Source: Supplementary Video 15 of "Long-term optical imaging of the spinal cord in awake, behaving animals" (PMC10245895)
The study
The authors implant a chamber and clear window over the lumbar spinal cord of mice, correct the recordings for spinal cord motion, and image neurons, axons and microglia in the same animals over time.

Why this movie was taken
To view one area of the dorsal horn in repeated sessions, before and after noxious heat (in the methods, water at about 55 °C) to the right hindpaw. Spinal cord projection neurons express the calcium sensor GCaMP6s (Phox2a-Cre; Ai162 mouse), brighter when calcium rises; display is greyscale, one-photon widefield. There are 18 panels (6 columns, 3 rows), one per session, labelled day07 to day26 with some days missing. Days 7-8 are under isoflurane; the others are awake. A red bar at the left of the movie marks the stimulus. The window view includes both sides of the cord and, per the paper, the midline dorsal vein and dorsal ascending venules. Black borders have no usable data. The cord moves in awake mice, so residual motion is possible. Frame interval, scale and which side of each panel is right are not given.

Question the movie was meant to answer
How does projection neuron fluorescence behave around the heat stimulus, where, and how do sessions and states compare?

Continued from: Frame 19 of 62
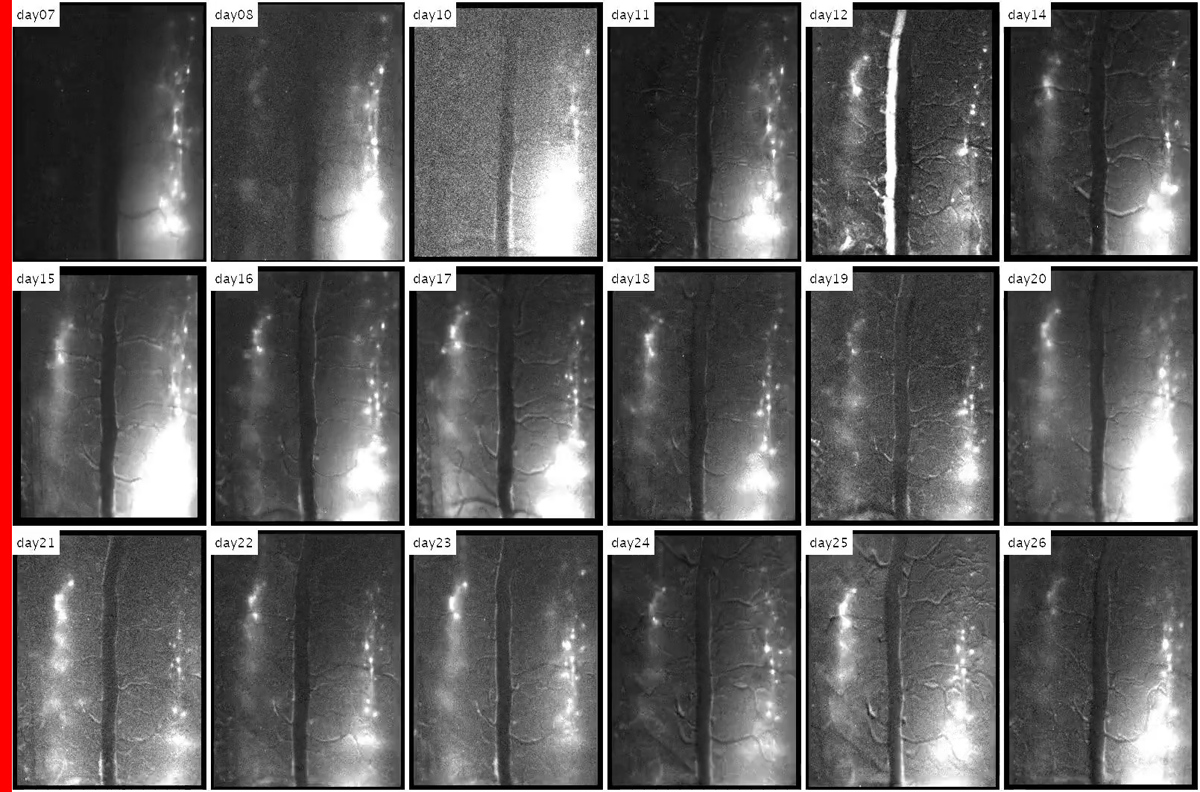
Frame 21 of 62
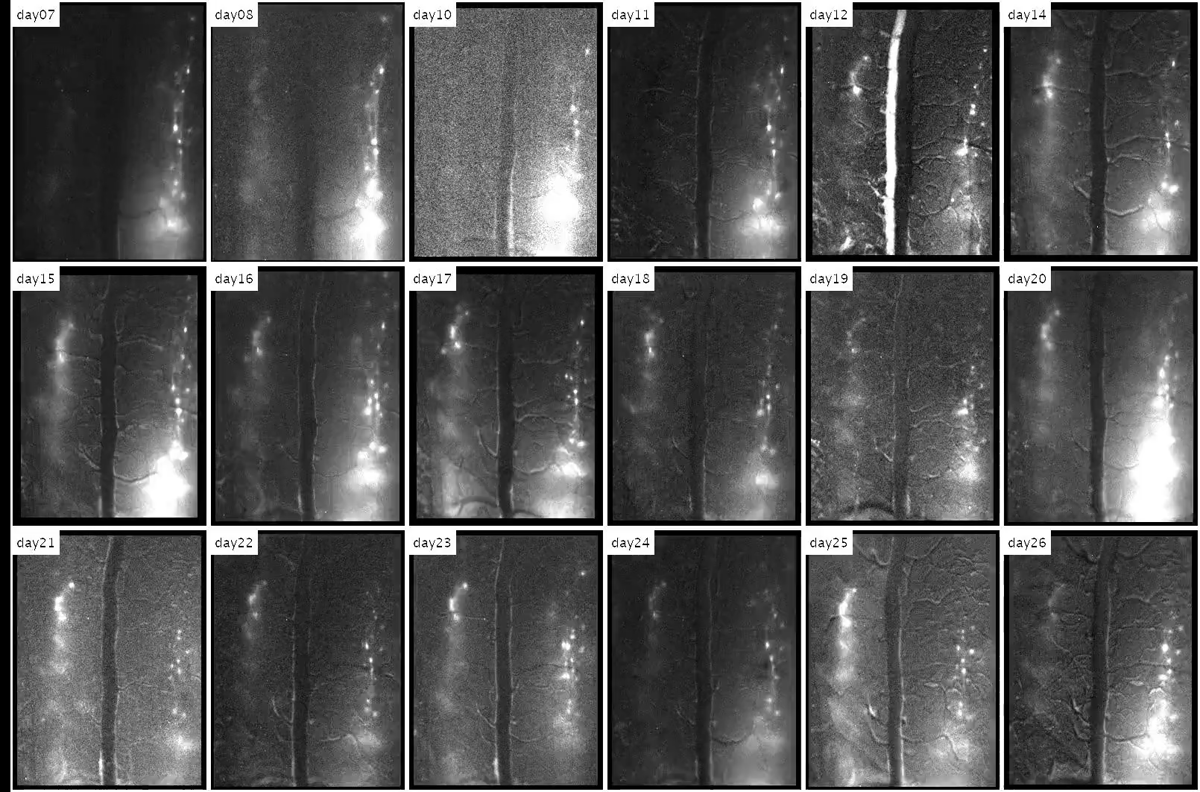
The projection neurons continue to lose heat-evoked calcium as the stimulus bar disappears, with no abrupt drop or off-response. Their decline began well before the bar ended, so firing probably fell earlier through adaptation, inhibition or loss of skin contact.

The late responder, day 15, now recedes clearly: its flooded territory contracts to a core and separate somata emerge along the column. Days 8 and 10 contract similarly, and day 7 fades further, so the anaesthetised responses are also recovering. Day 20 narrows but remains among the broadest, while days 11, 18 and 24 retain only modest haze. Signal remaining after the bar could reflect slow GCaMP6s decay, hot or sensitised skin, or afterdischarge, which is known in dorsal horn neurons after noxious heat.

Across the midline, days 16, 18 and 24 dim along with the stimulated side, while day 25 stays bright. Neither side changes at bar offset, so both components appear to follow the onset of the heat rather than its end.

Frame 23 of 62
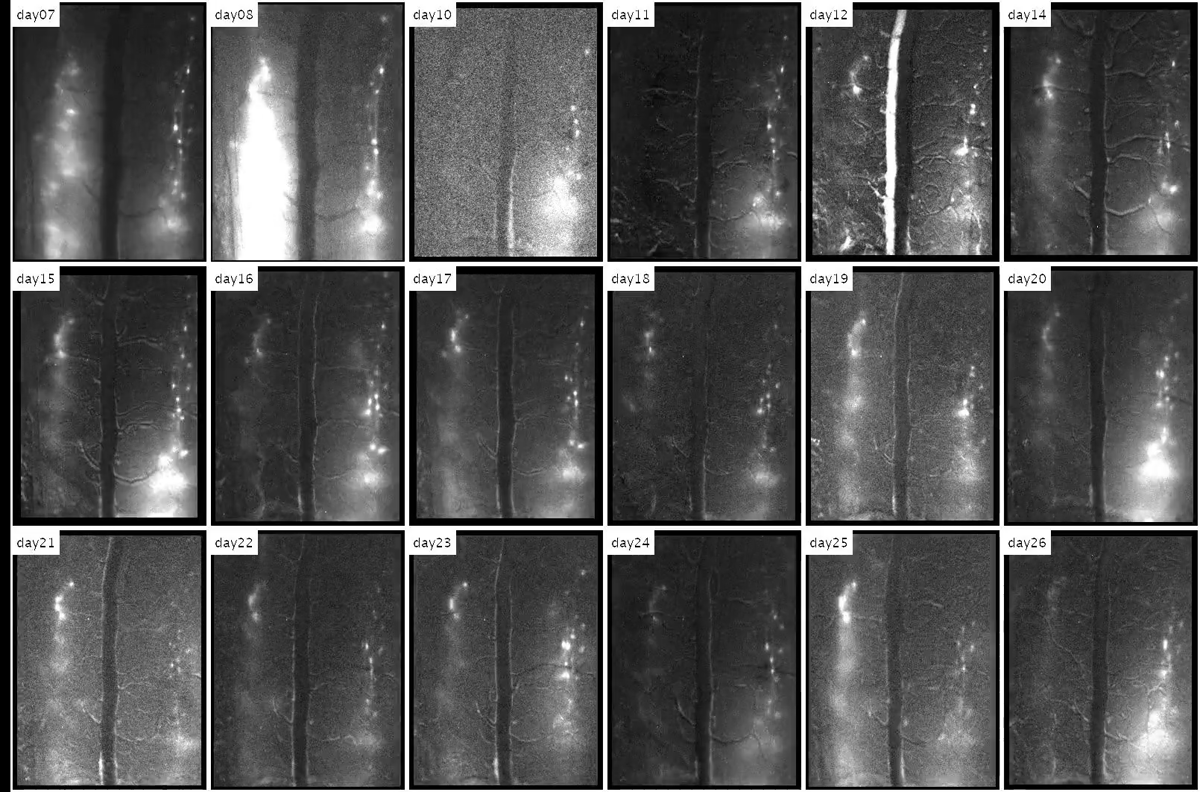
Under isoflurane, projection neurons across the midline now produce a large, delayed calcium surge after the stimulus bar has gone. It begins mainly along the middle of their column on days 7 and 8, then spreads and intensifies: day 7 reveals several discrete cells within haze, and day 8 saturates most of the column. The stimulated side fades meanwhile, and the glow largely stops at the midline, so scattered light is unlikely.

Both surges start in the same frame, two after the bar's last frame, although the two heat responses themselves began two frames apart. An unmarked, timed stimulus to the other paw would give this pattern most simply. A delayed commissural or descending drive, perhaps disinhibited by anaesthesia, would be expected to follow each session's own response, but is not excluded; nor is a slow spreading depolarisation. The delay also sets it apart from the awake opposite-side rise, which came within about three frames of the stimulated one.

No awake session shows a comparable surge, though day 19 brightens modestly on that side. Awake heat responses keep receding, clearly on days 10, 15 and 20, while day 26 stays bright, suggesting prolonged or renewed firing there.

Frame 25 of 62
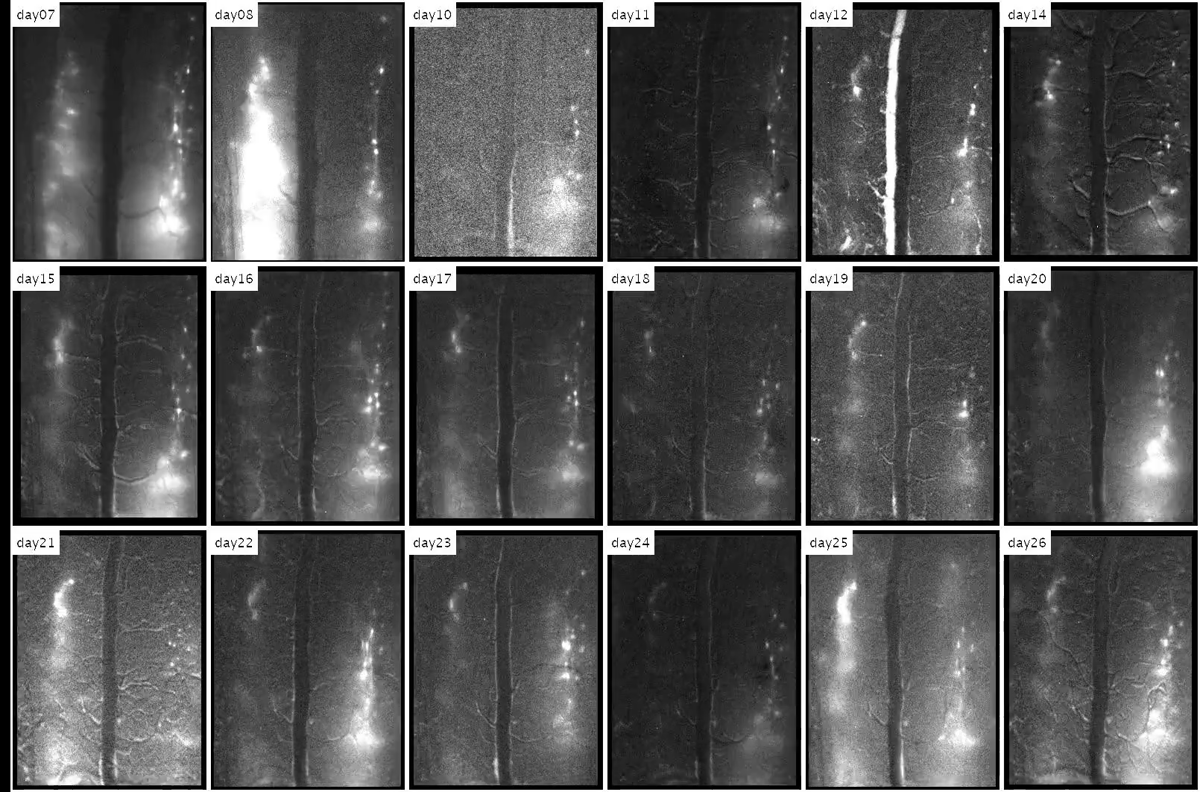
Projection neurons on the stimulated side are firing again in some sessions, well after the stimulus bar has gone. On day 22 a chain of mid-column cells and the paw territory brighten together within about a frame, and day 25 brightens in both places with haze across the midline. Day 7, under isoflurane, also rebrightens around its original response core. Afterdischarge, sensitised skin or, in awake mice, movement and licking could each supply this drive; the scattered timing argues against pure residual decay. Day 20 dips and then recovers at its core, which suggests brief renewed firing.

The anaesthetised surge across the midline is now waning: day 8's saturated column narrows and separates into patches, and day 7's haze thins between cells. Recovery this soon makes a long-lasting spreading depolarisation less likely, though it does not identify the trigger.

Days 15 and 10 keep fading. Day 26 holds its paw-side signal while mid-column cells and the opposite column rise, and day 21 also brightens across the midline. Dimming on day 14 is harder to read, since sharpened vessel edges indicate cord movement; vessels sharpen on day 26 too, so part of its rise could be refocusing.

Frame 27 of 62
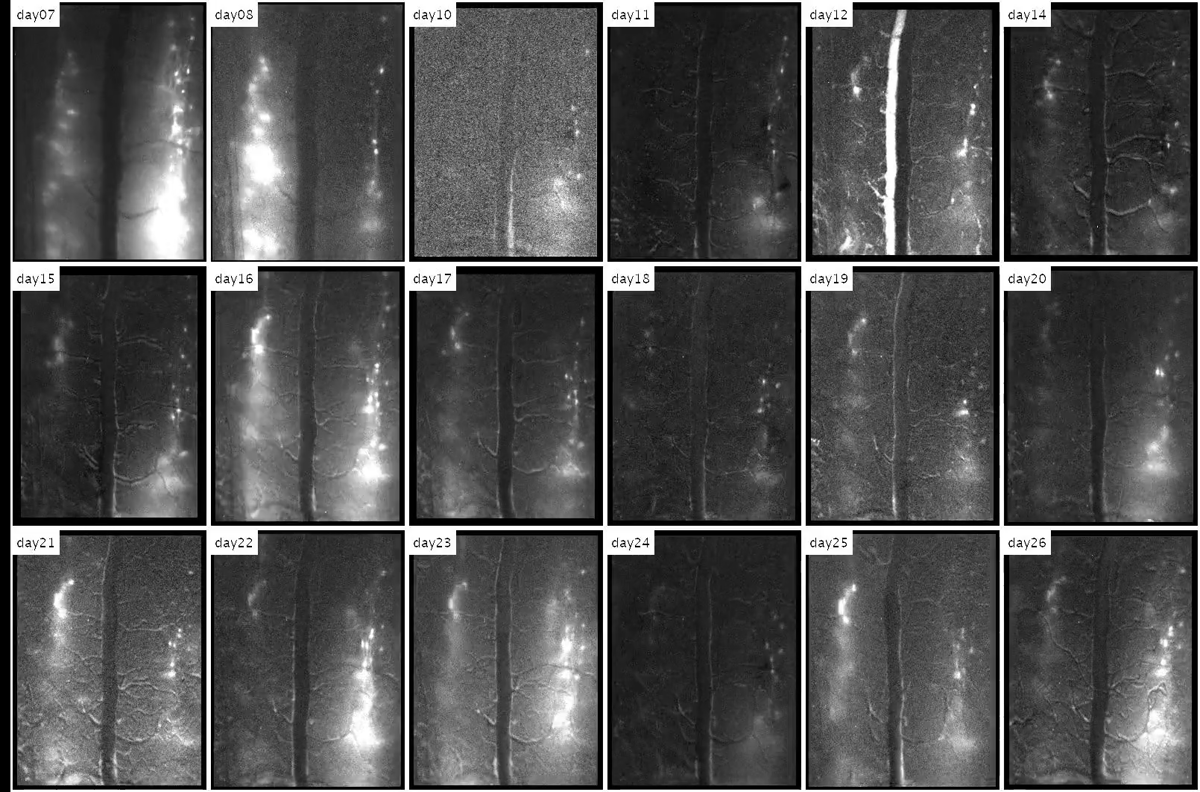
Under isoflurane, the day 7 projection neurons on the stimulated side are being driven hard a second time. The rebrightening I noted becomes a saturating flare over the paw territory within a frame, and more cells brighten along the column. Residual GCaMP6s decay cannot explain this, and licking or walking is unlikely in an anaesthetised mouse. Afterdischarge, an unmarked second stimulus, or slow disinhibited network activity remain possible. Day 8 shows no matching flare; its surge across the midline keeps breaking into separate patches as calcium clears.

Among awake sessions, day 16 brightens progressively on both sides of the cord, and day 23 does so mainly in the mid-column and paw territory, with a smaller rise opposite. This bilateral pattern fits a shared input, perhaps descending arousal or movement-related drive, better than lingering paw input alone. Days 15 and 25 dim, and day 20's core now fades clearly, so its recovery was brief at most. Day 22 stays active but is beginning to ease.

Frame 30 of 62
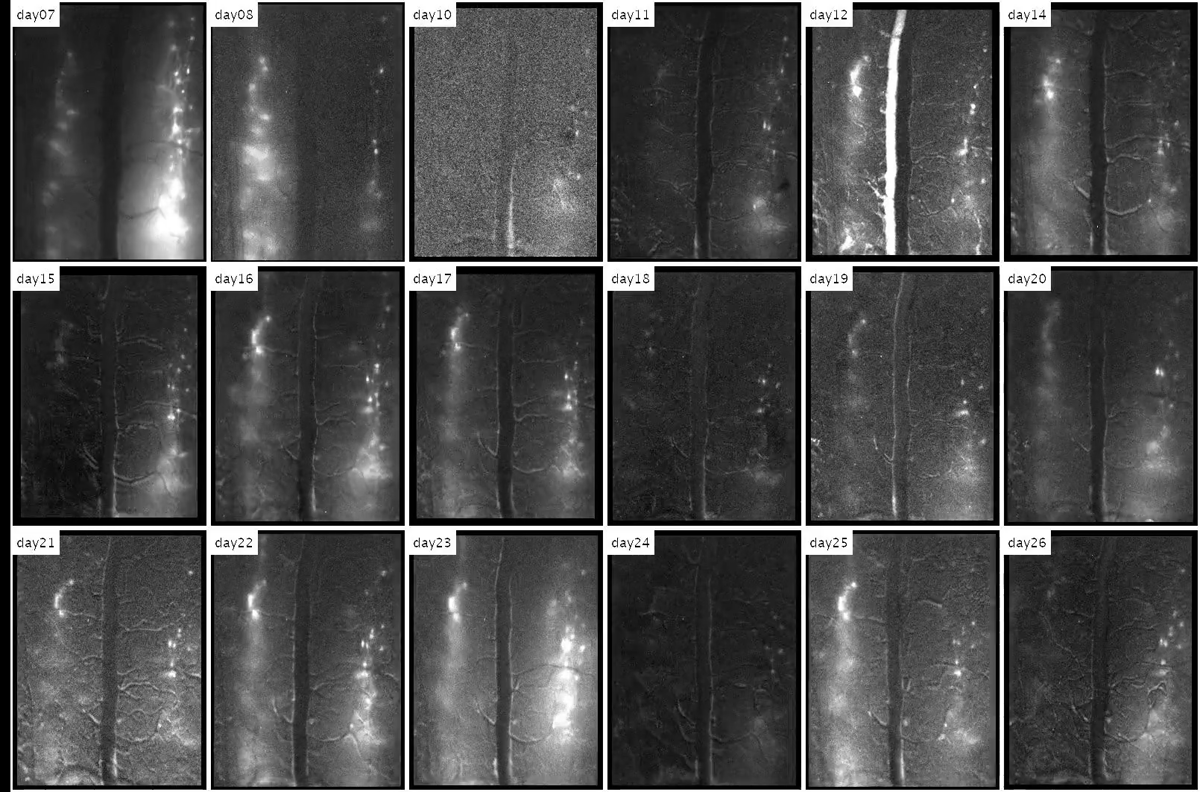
Activity is shifting away from the stimulated side in several awake sessions, as projection neurons across the midline start new calcium bouts. On day 22 the stimulated column contracts from a saturated band to separate somata while the opposite column climbs. Day 17 also rises on the opposite side, and days 12, 14 and 20 join late, within about a frame. The same elongated cluster brightens in several sessions, with haze along its column, suggesting a recurrent local ensemble with its neuropil. On day 14 stimulated-side cells and haze rise as well, but the other bouts lack a matching paw-territory rise. With start times that differ between sessions, movement, touch or descending arousal is likelier than the earlier heat.

Day 16 fades on both sides, still compatible with shared input, but day 22's opposite trends show that the two sides can be driven separately, so my bilateral explanation is not general. Day 23 stays high on both sides.

Under isoflurane, day 7's second flare shrinks towards its core and day 8's surge keeps clearing, so both were transient. Day 26 also falls, while day 25's dip and recovery coincides with sharpened vessel edges and may be movement.

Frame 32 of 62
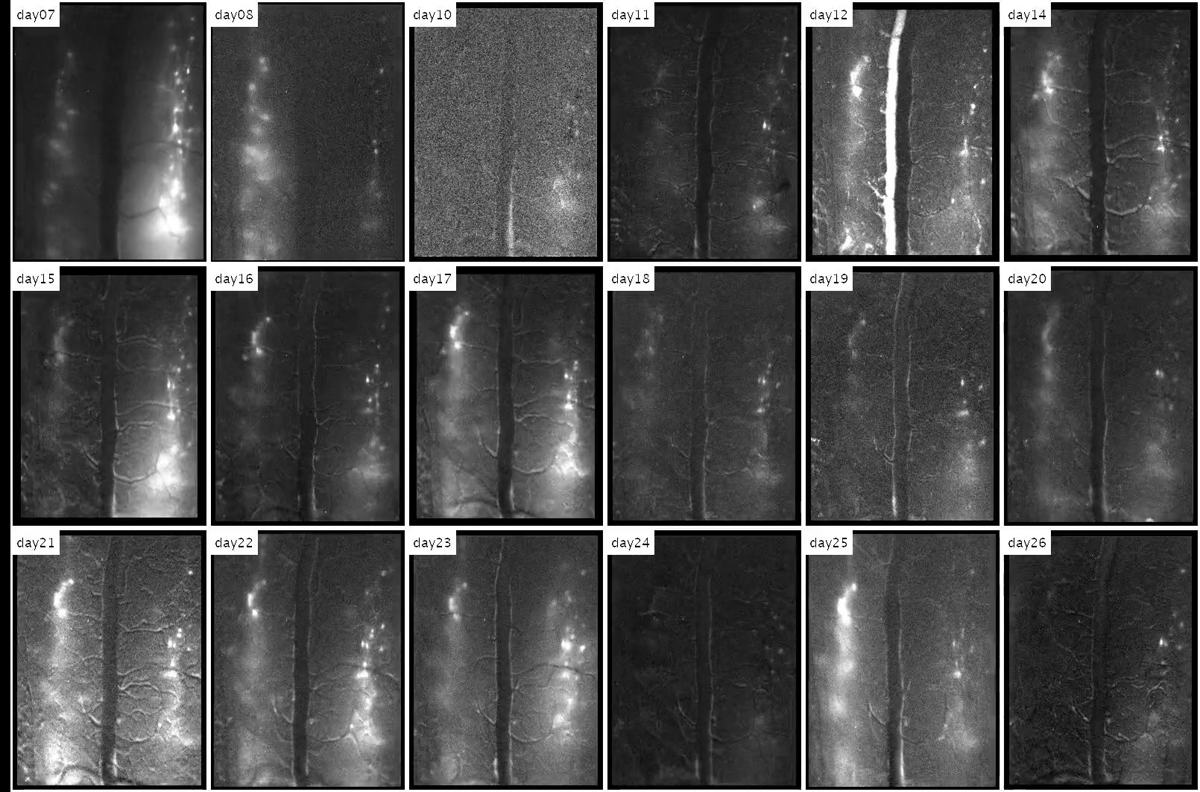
Projection neurons in the awake cord keep re-firing long after the heat, and which side is active differs by session. On day 15 calcium climbs progressively in the stimulated paw territory, far more than opposite. Day 25 does the reverse: the opposite column flares within about a frame and holds while the paw side stays modest, so calcium entry explains it better than the movement I suspected in that session. Days 17, 18 and 21 rise on both sides, so day 17's opposite-side bout has now gained a paw-territory component. Local touch or sensitised afferents could drive one-sided bouts, and descending arousal or movement the bilateral ones; behaviour is not shown.

Other bouts are ending. Day 16 dims on both sides, and day 23's saturated stimulated column resolves into separate cells as calcium clears. Under isoflurane, day 7's second flare and day 8's opposite-side surge decay smoothly without new bouts, consistent with less ongoing drive.

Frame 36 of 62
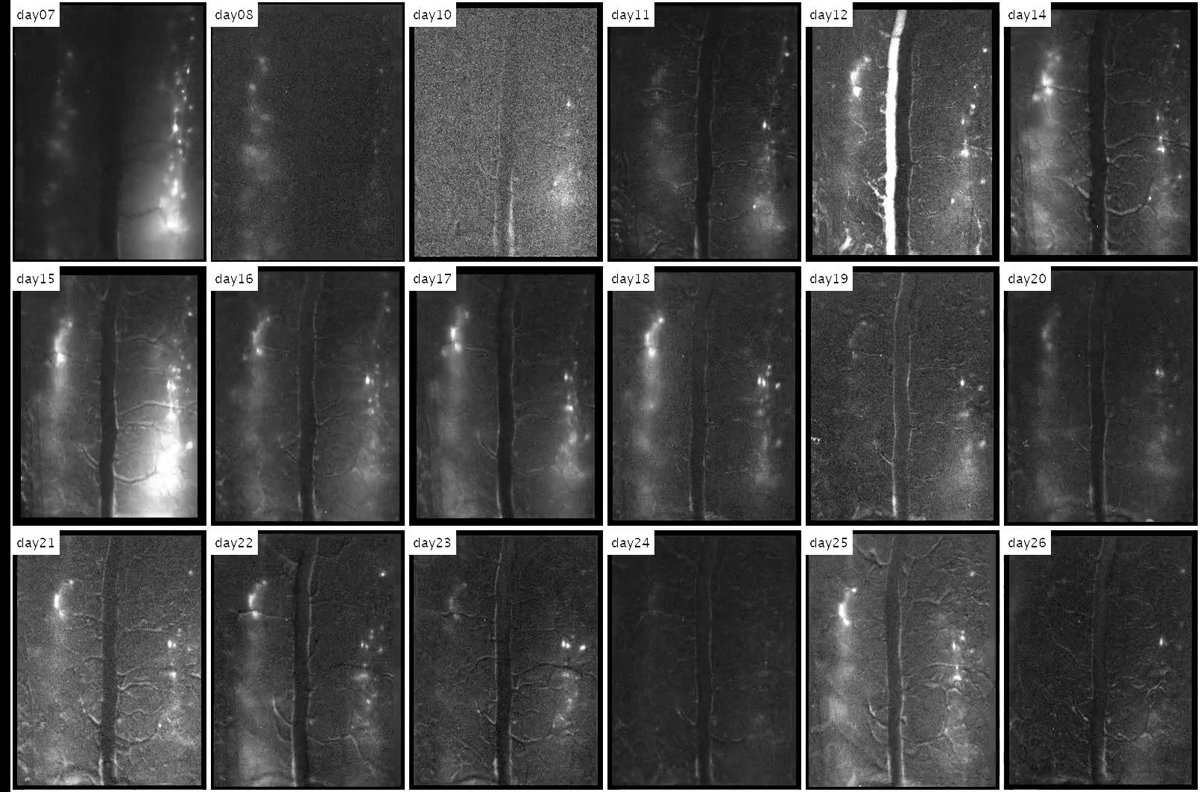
Most awake projection neurons are clearing calcium from their last bouts, but day 15 fires again on both sides of the cord. Its paw territory peaks, dims, then re-floods within about one frame as the elongated cluster across the midline brightens with its column of haze. The sudden reversal rules out residual GCaMP6s decay. A shared drive such as movement or descending arousal is likely, perhaps added to sensitised paw input, so my one-sided reading of day 15 holds only for its earlier rise. Day 16 also reverses its decline and rises more modestly on both sides together over about two frames, which fits the same kind of shared drive.

On day 18, both columns rise at first, then the opposite one holds while the stimulated haze falls away, so its activity is now mostly one-sided. Day 11 brightens modestly in the paw territory and opposite haze. Days 17, 22 and 23 lose their paw-side haze, leaving distinct somata; on days 17 and 22 the opposite cluster outlasts it, while days 21 and 25 dim across the midline.

Both anaesthetised sessions keep fading without new bouts, again fitting weaker ongoing drive.

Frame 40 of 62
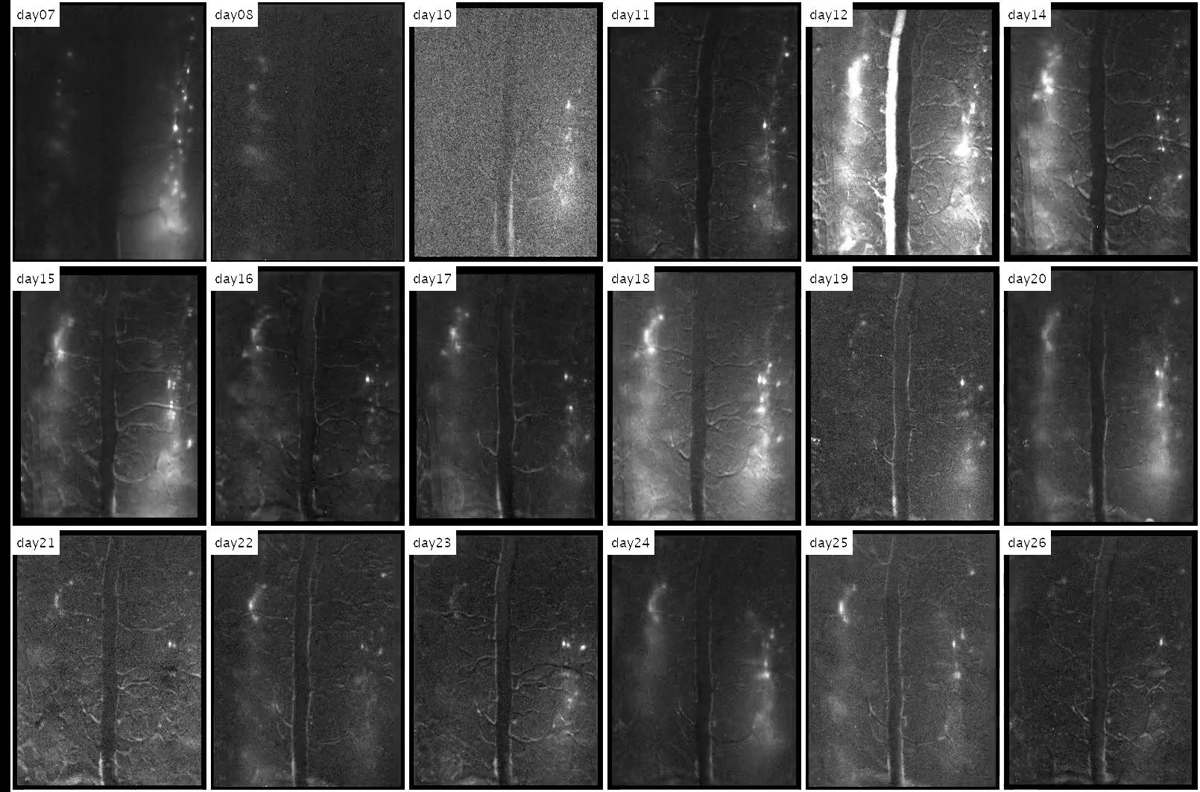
Projection neurons in several awake sessions now fire on both sides of the cord, at different times in each session. Day 24, nearly dark before, leads: over about two frames its paw territory, mid-column cells and the elongated cluster across the midline brighten together. On day 12 both columns climb together, the opposite one levelling off while the paw territory is still rising. Days 18 and 20 rise late, with chains of stimulated-side somata and haze brightening along with the opposite column, so day 18 is no longer mostly one-sided. This recurring coupling suggests a shared drive, probably movement or descending arousal, with local input setting how far each side rises. Vessel edges and background also brighten on days 12 and 18, so cord movement or scattered light may exaggerate the spread.

Day 15 clears calcium on both sides, its flooded territory resolving into separate somata. Days 16, 17, 21 and 25 also dim. The anaesthetised sessions keep fading without new bouts, so this late bilateral re-firing appears only in awake sessions, though two anaesthetised recordings are few.

